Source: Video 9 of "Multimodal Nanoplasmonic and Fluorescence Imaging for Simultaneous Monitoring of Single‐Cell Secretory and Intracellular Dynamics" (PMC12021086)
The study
The authors build a microscope that images label-free secretion around single living cells, on a gold nanohole sensor coated with capture antibody, together with fluorescence inside the same cells. Cells are loaded singly into open-top polymer microwells (150 µm diameter).

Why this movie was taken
A Chinese hamster ovary (ExpiCHO-S) cell was transiently transfected with a plasmid encoding the two human IL-12 subunits and EGFP under one promoter, separated by T2A sequences. IL-12 is secreted; EGFP stays inside the cell and reports expression level. This movie is the EGFP channel (green); bright-field and IL-12 secretion maps of the cell are separate movies. Single panel, 40x water-dipping objective, 37 °C, one frame every 15 min, clock in minutes (0 to 630). Solid white lines are cell boundaries, segmented from bright-field. Fluorescence is background-corrected and set to zero outside the boundaries, so black there is processing. The dashed circle is not explained; it probably marks the microwell. No scale bar.

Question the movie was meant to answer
How does the intracellular EGFP signal behave over time in a single transfected cell?

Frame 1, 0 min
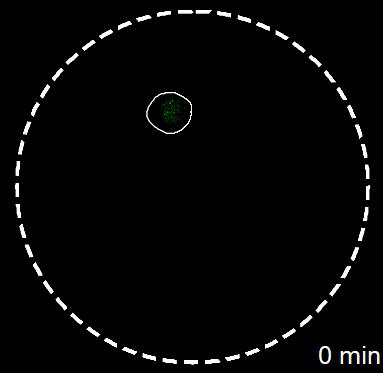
The system is a single ExpiCHO-S cell, a suspension-adapted hamster ovary line used for protein production, turned into a temporary IL-12 factory by a plasmid. One promoter drives one transcript, and T2A sequences make the ribosome skip a peptide bond, so the two IL-12 subunits and EGFP emerge as separate proteins. The subunits, known from other work as p35 and p40, normally pair in the ER, pass through the Golgi and leave the cell, whereas EGFP accumulates in the cytosol and can diffuse into the nucleus. EGFP is stable and needs time to fold and mature, so its brightness reports accumulated expression, slightly delayed, rather than the instantaneous synthesis rate or secretion itself. The movie asks how that pool changes over about ten hours.

At the start, the cell is alone and rounded, roughly 19 µm across if the dashed circle is the 150 µm well, as expected for a weakly attached CHO cell. It holds little EGFP: the signal is faint, grainy and confined to the cell's middle. Expression has probably begun only recently or is low. The central patch probably reflects the thickest part of the cell, perhaps including the nucleus, with the thinner rim lost in background correction, rather than true EGFP confinement.

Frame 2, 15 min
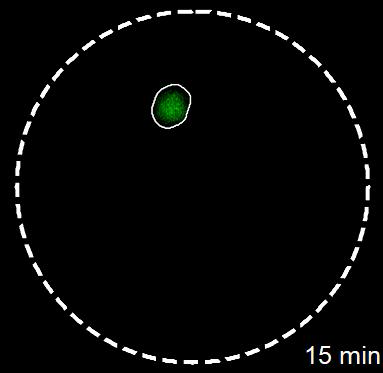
The cell now shows a much larger EGFP signal: within 15 minutes, the faint central grains have become a continuous glow filling most of the cell. Ongoing translation and the maturation of EGFP already made would both push the signal up, so the plasmid is probably being actively expressed. Still, so steep a step in one interval is surprising for a protein that typically takes tens of minutes to become fluorescent. Part of it may come from a focus change or from signal rising above the subtracted background, so I would not read a synthesis rate from it yet.

The cell also becomes slightly more compact and oval, but the outlined area shrinks only about a tenth, too little for contraction alone to concentrate EGFP this much. The glow fades smoothly toward the rim with no dark nucleus, which supports the earlier thickness reading and fits soluble EGFP spread through cytosol and nucleus.

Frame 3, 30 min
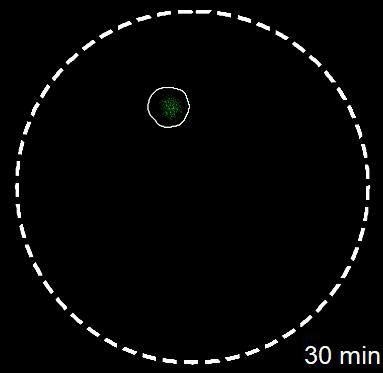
The cell probably still holds about as much EGFP as it did 15 minutes ago, although its signal has collapsed to a faint, grainy patch much like the one at the start. EGFP typically lasts about a day in mammalian cells, so normal turnover could not remove most of it in one interval. Dilution fails too, because the outlined area is almost unchanged. Leakage through a damaged membrane could empty the cytosol this fast, but it would not explain the preceding jump, and the outline shows no collapse. A shift in focus, illumination or background subtraction explains both steps more simply, so I would now withdraw the 15-minute rise as evidence of active expression.

The cell itself has changed from oval back to nearly round, with one slightly flattened side, so its cortex is still remodelling. The remaining signal lies off-centre, away from that side, perhaps where the cell body is thickest.

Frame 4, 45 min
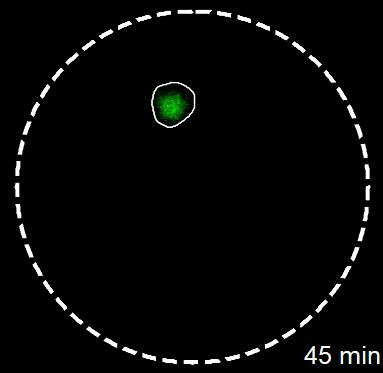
The cell still holds its EGFP pool: the signal that collapsed at 30 minutes returns as a continuous glow, broadly like that at 15 minutes. A cell that had leaked its cytosol could not rebuild the pool this quickly, so this argues against membrane damage. New EGFP may contribute, but a low-high-low-high sequence fits changing focus or detection better than bursts of synthesis. Only a trend lasting several frames would reveal the expression rate.

The cell's shape does change. Its boundary draws in by about 2 µm on the previously flattened side and advances by a similar distance on the opposite side, becoming more angular, while the EGFP-rich centre hardly moves. The cell is probably pushing out a thin margin or broad bleb by actomyosin remodelling, with its thick body lagging behind. Thin cytoplasm there would explain the dim front. The matching bright-field movie supports this: the dark, dense cell body is displaced from that margin in the same direction and by a similar amount as the EGFP, so the margin is not just a timing mismatch between channels.

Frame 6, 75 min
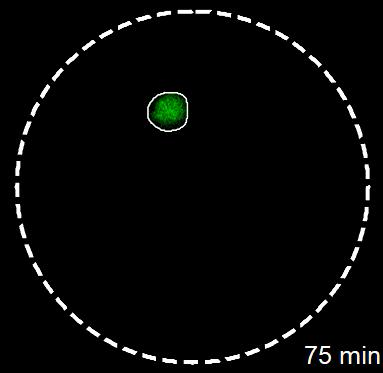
The cell is probably adding to its EGFP pool: the signal has held and broadened over half an hour without the earlier collapse, and it now nearly fills the outline instead of only the middle. The broadening is a better hint of ongoing expression than the 15-minute jump, since it builds gradually, at a pace compatible with translation followed by EGFP maturation. It is still not a clean measure. The cell's footprint shrinks by about 15%, so a rounder, thicker cell would stack more EGFP under each point and lift its thin rim above background.

The cell gives up the dim margin it had extended at 45 min: that side draws in by roughly 3 µm, while the opposite side advances by a smaller amount. The corners soften back toward a compact, rounded shape. This fits a short-lived protrusion pulled back by cortical actomyosin. The dim margin now lies on the newly advanced side, again suggesting that the EGFP-rich cell body trails the edge.

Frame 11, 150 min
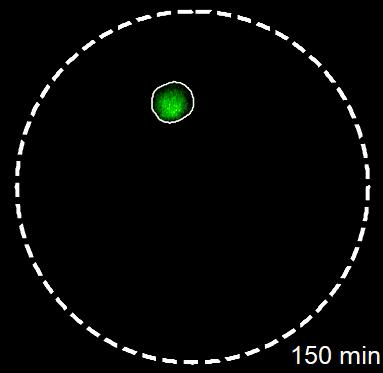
The cell is now accumulating EGFP, as expected if the plasmid is being transcribed and translated faster than this long-lived protein is lost. Over 75 minutes its whole-cell signal climbs gradually by roughly 30%, with its middle clearly brighter by 120 min and brightest now, and without the collapse seen at 30 min. Its footprint is about 5% larger than at 75 min, so lateral compaction cannot explain the rise, although changes in height or focus could still contribute. This is the multi-frame trend the early jumps lacked. Each new EGFP implies IL-12 subunits translated from the same transcript, but not that IL-12 has left the cell.

The cell also keeps reshaping, with a shallow dent at 90 min and a blunt corner at 120 min, both short-lived, and ends about 4 µm from its earlier position. Its dim margin changes sides, and now lies on the side toward which the cell has shifted. That suits weak attachment with cortical contractions, or passive drift, more than sustained directed crawling.

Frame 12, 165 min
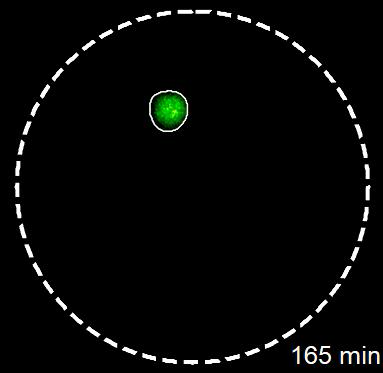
The cell probably continues to accumulate EGFP: its signal is slightly stronger, especially in the middle, extending the rise seen up to 150 min. The footprint shrinks by nearly a tenth, so a taller cell stacking more EGFP along the light path probably explains part of the brighter middle. It would not by itself raise the signal summed over the whole cell, which is about 5% higher, a gain too small to rest on one frame. An off-centre bright patch appears within the glow. EGFP from this construct should be soluble, so the patch more likely marks locally thicker cytoplasm or noise than an organelle, unless it persists.

The cell also shifts about 4 µm toward the centre of the well, roughly reversing its recent displacement, and narrows into a blunt, tapered shape. Reversal argues further against directed crawling and for loose attachment with cortical remodelling or passive drift. The EGFP-rich body moves only about half as far as the outline, leaving the dim margin on the newly advanced side. A lagging cell body is the simplest reading, since in the matching bright-field movie the dense body was displaced together with the EGFP at 45 and 150 min.

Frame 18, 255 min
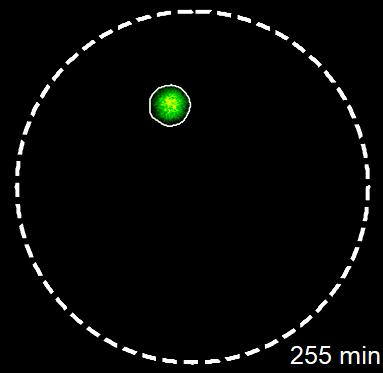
The cell keeps building up its EGFP pool, so the plasmid is probably still being transcribed and translated well ahead of EGFP loss. The whole-cell signal hardly changes at 180 min, rises clearly at 195, and then climbs in almost every frame to 255 min, ending at least a quarter above its 165 min level. The bright middle sharpens most obviously from 210 min, which makes the rise look more stepped than it is. The footprint at 255 min is slightly larger than at 165 min, so lateral compaction cannot explain the gain, which makes accumulation more convincing than it was at 165 min. Changes in height or focus could still account for the small departures from a steady climb.

The off-centre bright patch seen at 165 min does not persist in one place. The brightest region settles near the middle of the now rounder cell and fades smoothly toward the rim, supporting soluble EGFP in a thick, rounded body rather than a labelled organelle. The cortex stays active, forming a blunt corner at 180 min and a flattened side at 210 min, yet the cell ends only about 2 µm away, without sustained migration or division.

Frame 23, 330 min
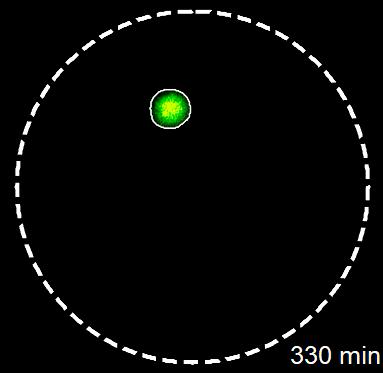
The cell is still making EGFP faster than it loses it, so its pool has not yet reached a steady state. At 270 min the bright middle weakens, but the signal summed over the cell is nearly unchanged. By 285 to 300 min that sum is close to a tenth above its 255 min level, and it strengthens again at 315 min and roughly holds at 330, with a broader bright centre. The footprint shrinks by only about 5%, too little for lateral compaction alone to explain this, though height and focus could add to it. The weaker middle at 270 min therefore looks like EGFP spread differently in the image, by cell height or focus, rather than EGFP lost. With no division seen, the pool has not been split between daughters, so persistent transcripts and slow turnover would let it keep building.

The cortex forms a blunt corner at 270 min that is gone by 285 min, and the cell shifts only 1 to 2 µm overall. A dim rim now surrounds most of the EGFP-rich body, as expected for a rounded cell that is thinner toward its edge.

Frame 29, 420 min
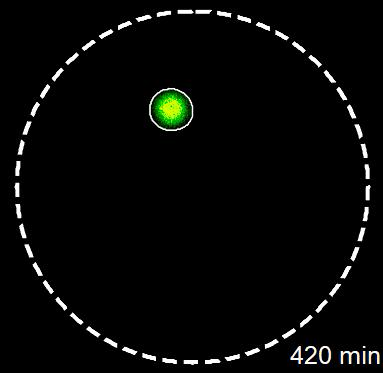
The cell is still building its EGFP pool about seven hours in, so synthesis continues to outpace loss. The gain is not smooth: the bright centre hardly strengthens from 345 to 375 min, rises at 390, slips at 405, and is broadest and strongest now. Its footprint has meanwhile grown by roughly 10 to 15%, so lateral compaction would have worked against this gain. The centre now looks nearly uniform, so if the display is close to its limit, further accumulation there could be hidden.

The larger outline could reflect slight flattening or a real volume gain. As a sphere it would imply nearly 20% more volume in 90 min, fast for ordinary CHO growth, so flattening, swelling or segmentation error probably contributes.

Cortical remodelling stays transient. A blunt corner at 360 min disappears, the cell shifts about 3 µm at 375 min and largely returns by 390, and another corner at 405 has smoothed away now. The cell remains single and loosely held, with no division visible.

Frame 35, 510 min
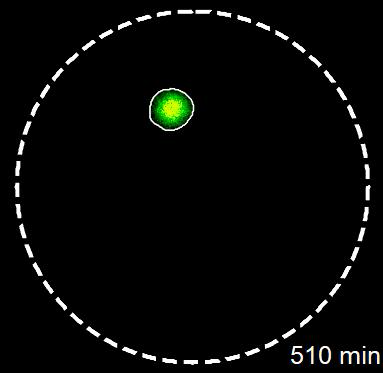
The cell's EGFP pool has probably levelled off. The signal dips at 450 min, recovers by 465, and ends about as strong as at 420, with a slightly narrower bright centre. Display clipping could hide a gain in the centre, but the dimmer zone around it should still brighten or spread, and it does not clearly do so. Because EGFP is long-lived, a true plateau would mean that net synthesis has slowed, perhaps as plasmid transcripts decline, unless photobleaching or a height change masks continued production. IL-12 secretion could follow a different course, since the ER and Golgi add their own delay.

The footprint stays close to its 420 min size, so the earlier enlargement was not a one-frame segmentation error, but growth at that pace has not continued.

The cortex keeps remodelling: blunt, EGFP-poor corners form at 435 and 465 min, the cell becomes oval at 480, rounds at 495, and has a flattened flank now. It ends within about 1 µm of its 420 min position, still undivided.

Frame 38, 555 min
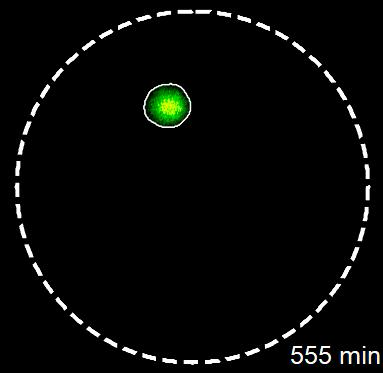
The cell's EGFP pool probably remains near its plateau. The signal stays strong through 525 and 540 min, and at 555 its bright centre becomes smaller. The signal summed over the cell falls by only about 4%, and the dim outer zone does not weaken, so the EGFP is mostly spread over a wider area rather than lost. The footprint has meanwhile grown by about 10% since 510 min, so a flatter cell would stack less EGFP under each point; swelling or a focus change could contribute too. A single slightly lower frame does not show that the pool is shrinking. It does make continued strong accumulation harder to see, which fits net synthesis having slowed.

The cell is a smooth oval at 525, forms a blunt, EGFP-poor corner at 540, then loses it and shifts about 3 µm toward the nearest well wall by 555. The bright body ends slightly off-centre, leaving a wider dim margin on the advancing side. This repeats the earlier lag between body and outline, and still fits cortical remodelling or passive drift in a loosely attached cell.

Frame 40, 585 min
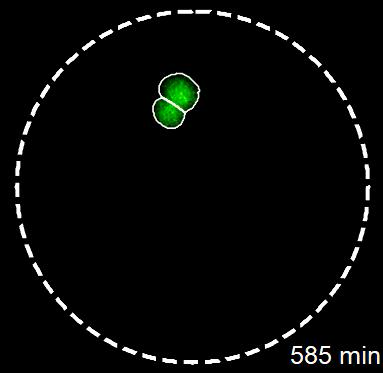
The cell has divided: between 570 and 585 min, one round body becomes two touching daughters, each still holding EGFP. Furrow ingression typically takes minutes in mammalian cells, so it fell between frames. An actomyosin ring probably pinched the cell in two; the daughters may still share a midbody bridge. At 570 min the cell is large and nearly circular, as expected of mitotic rounding, and its middle is clearly dimmer while its periphery is not. The bright EGFP looks split into two patches, but this unevenness is no greater than the grain in several earlier frames, so it should not be read as chromosomes excluding EGFP.

Both daughters are dimmer than their mother. Soluble EGFP is shared out with the cytoplasm, and smaller cells stack less along the light path, so each should look dimmer without degradation. Sharing alone should conserve the total, however, and the two together show about a quarter less signal than the mother at 570 min; focus, or thin rims lost to background correction, may explain this. One outline covers roughly 1.6 times the other's area, from unequal division, a tilted axis or segmentation.

The 555 min enlargement, which I read as flattening, may instead reflect mitotic swelling: other animal cells gain 10 to 30% in volume within minutes of entering prometaphase (PMC7423972), and this footprint growth would be roughly 15% in a sphere. Mitotic repression of transcription is too brief to explain the plateau since 420 min.

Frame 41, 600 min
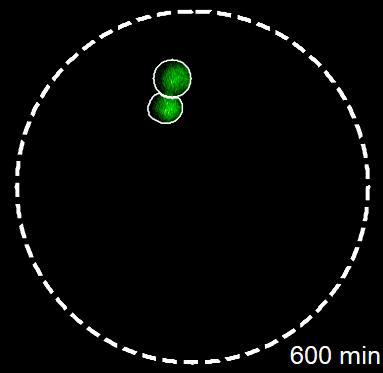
The two daughters are separating after cytokinesis and rounding up as individual cells. Their centres move from about 11 to 13 µm apart, the contact shortens by roughly a third, and the notch between them deepens. Cortical tension in each cell probably peels them apart, though a midbody bridge could still tether them. The flat interface now bows into the smaller daughter, suggesting a stiffer or more pressurised larger cell, or simply one overlapping the other in projection. The pair also rotates slightly.

Both daughters keep bright EGFP, so neither shows signs of leaking. The larger is now slightly dimmer in its centre, within the earlier flicker. The outlined areas differ by about 1.4-fold, down from 1.6, so tilt or segmentation probably exaggerated the inequality at 585 min.

Both cells have their dim margin on the same side, with the EGFP displaced by about 1 µm in each. In the matching bright-field movie the dense bodies of the daughters do not show this shared shift, so here the pair has probably moved between the two exposures. That differs from the undivided mother at 45 and 150 min, whose dense body was displaced together with its EGFP, so a lagging cell body remains the better reading there.

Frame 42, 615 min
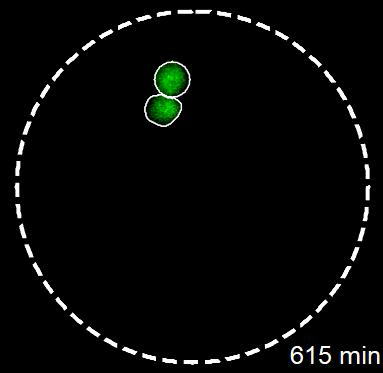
The daughters remain in contact and their peeling has slowed: their shared interface shortens only slightly, by roughly a tenth to a sixth, while their centres stay about 13 to 14 µm apart. A midbody bridge could still link them, but would not be resolved here. The rounder daughter tightens into a near-perfect circle, its footprint falling by about a tenth. Its sister's grows by a similar fraction and gains blunt corners, probably renewed cortical remodelling after mitotic exit.

Their outlined areas now differ by only about 15%, so the inequality at 585 min probably came mainly from tilt, overlap or segmentation, not from a strongly unequal division.

EGFP brightness is similar in both, as expected when a soluble protein is shared with the cytoplasm; the small changes since 600 min lie within the flicker. The EGFP now sits nearly centrally in the round daughter, but in its sister it remains displaced by about 1 µm, leaving a dim margin on the side it had at 600 min. The two cells no longer share one offset, so a fixed misalignment between channels does not fit; movement between exposures or a thin margin in the reshaping sister could.

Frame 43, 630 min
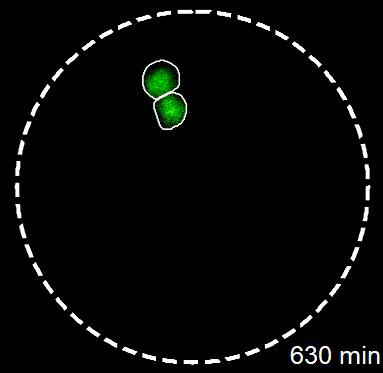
The daughters stay pressed together rather than continuing to separate. Their interface lengthens slightly, by roughly a tenth to a fifth, and flattens, while their centres stay about 14 µm apart, so the peeling after 585 min has stopped and may be partly reversing. Cortical relaxation after mitosis, renewed adhesion or a different tilt could restore contact; any midbody bridge remains unresolved. If identities are unchanged, the pair pivots by about 35°, probably through loose attachment and cortical activity. The formerly round daughter enlarges by about a tenth, and its sister becomes tapered.

The dim margins now face mainly away from the sister in one cell and, more weakly, toward the tapered flank in the other. These different directions again argue against a fixed misalignment between channels, leaving rotation between exposures or thin, remodelling margins.

EGFP stays similarly bright in both daughters, with only flicker-sized changes. Over the movie, the pool probably accumulates, levels off from about 420 min, and passes to both daughters at division.

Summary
A single ExpiCHO-S cell translates one plasmid transcript into separate IL-12 subunits and EGFP. Known biology sends IL-12 out through the ER and Golgi, while stable EGFP stays in the cytosol and nucleus. EGFP therefore records accumulated expression, with a maturation delay.

The cell starts with faint EGFP at 0 min. The jump at 15 min and collapse at 30 min are too fast for ordinary synthesis and turnover, so detection probably fluctuated. From 45 min the whole-cell signal climbs almost steadily, roughly threefold on the display scale, to about 420 min. It then stays within a few percent to 540, suggesting that net synthesis slowed. At 555 the cell is larger and its centre begins to dim, more clearly at 570, probably as it rounds and swells for mitosis. Throughout, the loosely held cell forms and withdraws short-lived, EGFP-poor corners without sustained migration.

Between 570 and 585 min the cell divides. Both daughters keep EGFP but are dimmer than their mother. They partly peel apart to 615, then stay pressed together and pivot by 630.

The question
Intracellular EGFP rises over about seven hours, probably plateaus, then passes to both daughters at division. The movie answers this partly. The rise is clear from 45 to 420 min. The plateau (420 to 540 min) is fairly well supported, because the dimmer zone around the centre also stops brightening, but the centre is at the display limit, so a small further gain could be hidden. The inheritance is clear at 585 to 630 min, but how much EGFP each daughter received is not. Brightness also depends on cell height and focus, so total EGFP and synthesis rate need integrated raw intensities. This movie does not show IL-12 release; the companion secretion map of the same cell shows a halo of captured IL-12 that is weak until about 165 min, grows to about 480, and then roughly levels off.

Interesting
1. The expressing cell divides, so EGFP per cell falls without degradation and secretion afterwards has two sources. The companion map shows no clear jump in captured IL-12 around the daughters by 630 min. Saturated capture sites, the area masked by the cells and the short 45 min follow-up could hide one, so the effect of division on secretion remains unknown. A longer recording on unsaturated sensor would test it.

2. The daughters look dimmer than size alone may explain. Their outlines are about 0.8 times the mother's diameter, as equal division of a sphere predicts, so the path length through each should fall only about 20%, yet their centres are a third to a half dimmer than the mother's at 570 min. The displayed signal of both together is only about two thirds of the plateau, and the true gap may be larger because the mother's centre was at the display limit. Focus, thin rims lost to background correction or bleaching could contribute; real EGFP loss is a low-confidence alternative. Summed intensity from z-stacks across division would distinguish these.

3. EGFP levels off roughly 2.5 hours before division, and captured IL-12 about an hour later, an order that secretory delay would predict. Declining transcripts or a cell-cycle effect on expression could cause this, but display saturation, bleaching, cell height and a filling sensor leave my confidence low to moderate. Many cells aligned to division, with a cell-cycle reporter, live mRNA imaging and unsaturated data, would test it.

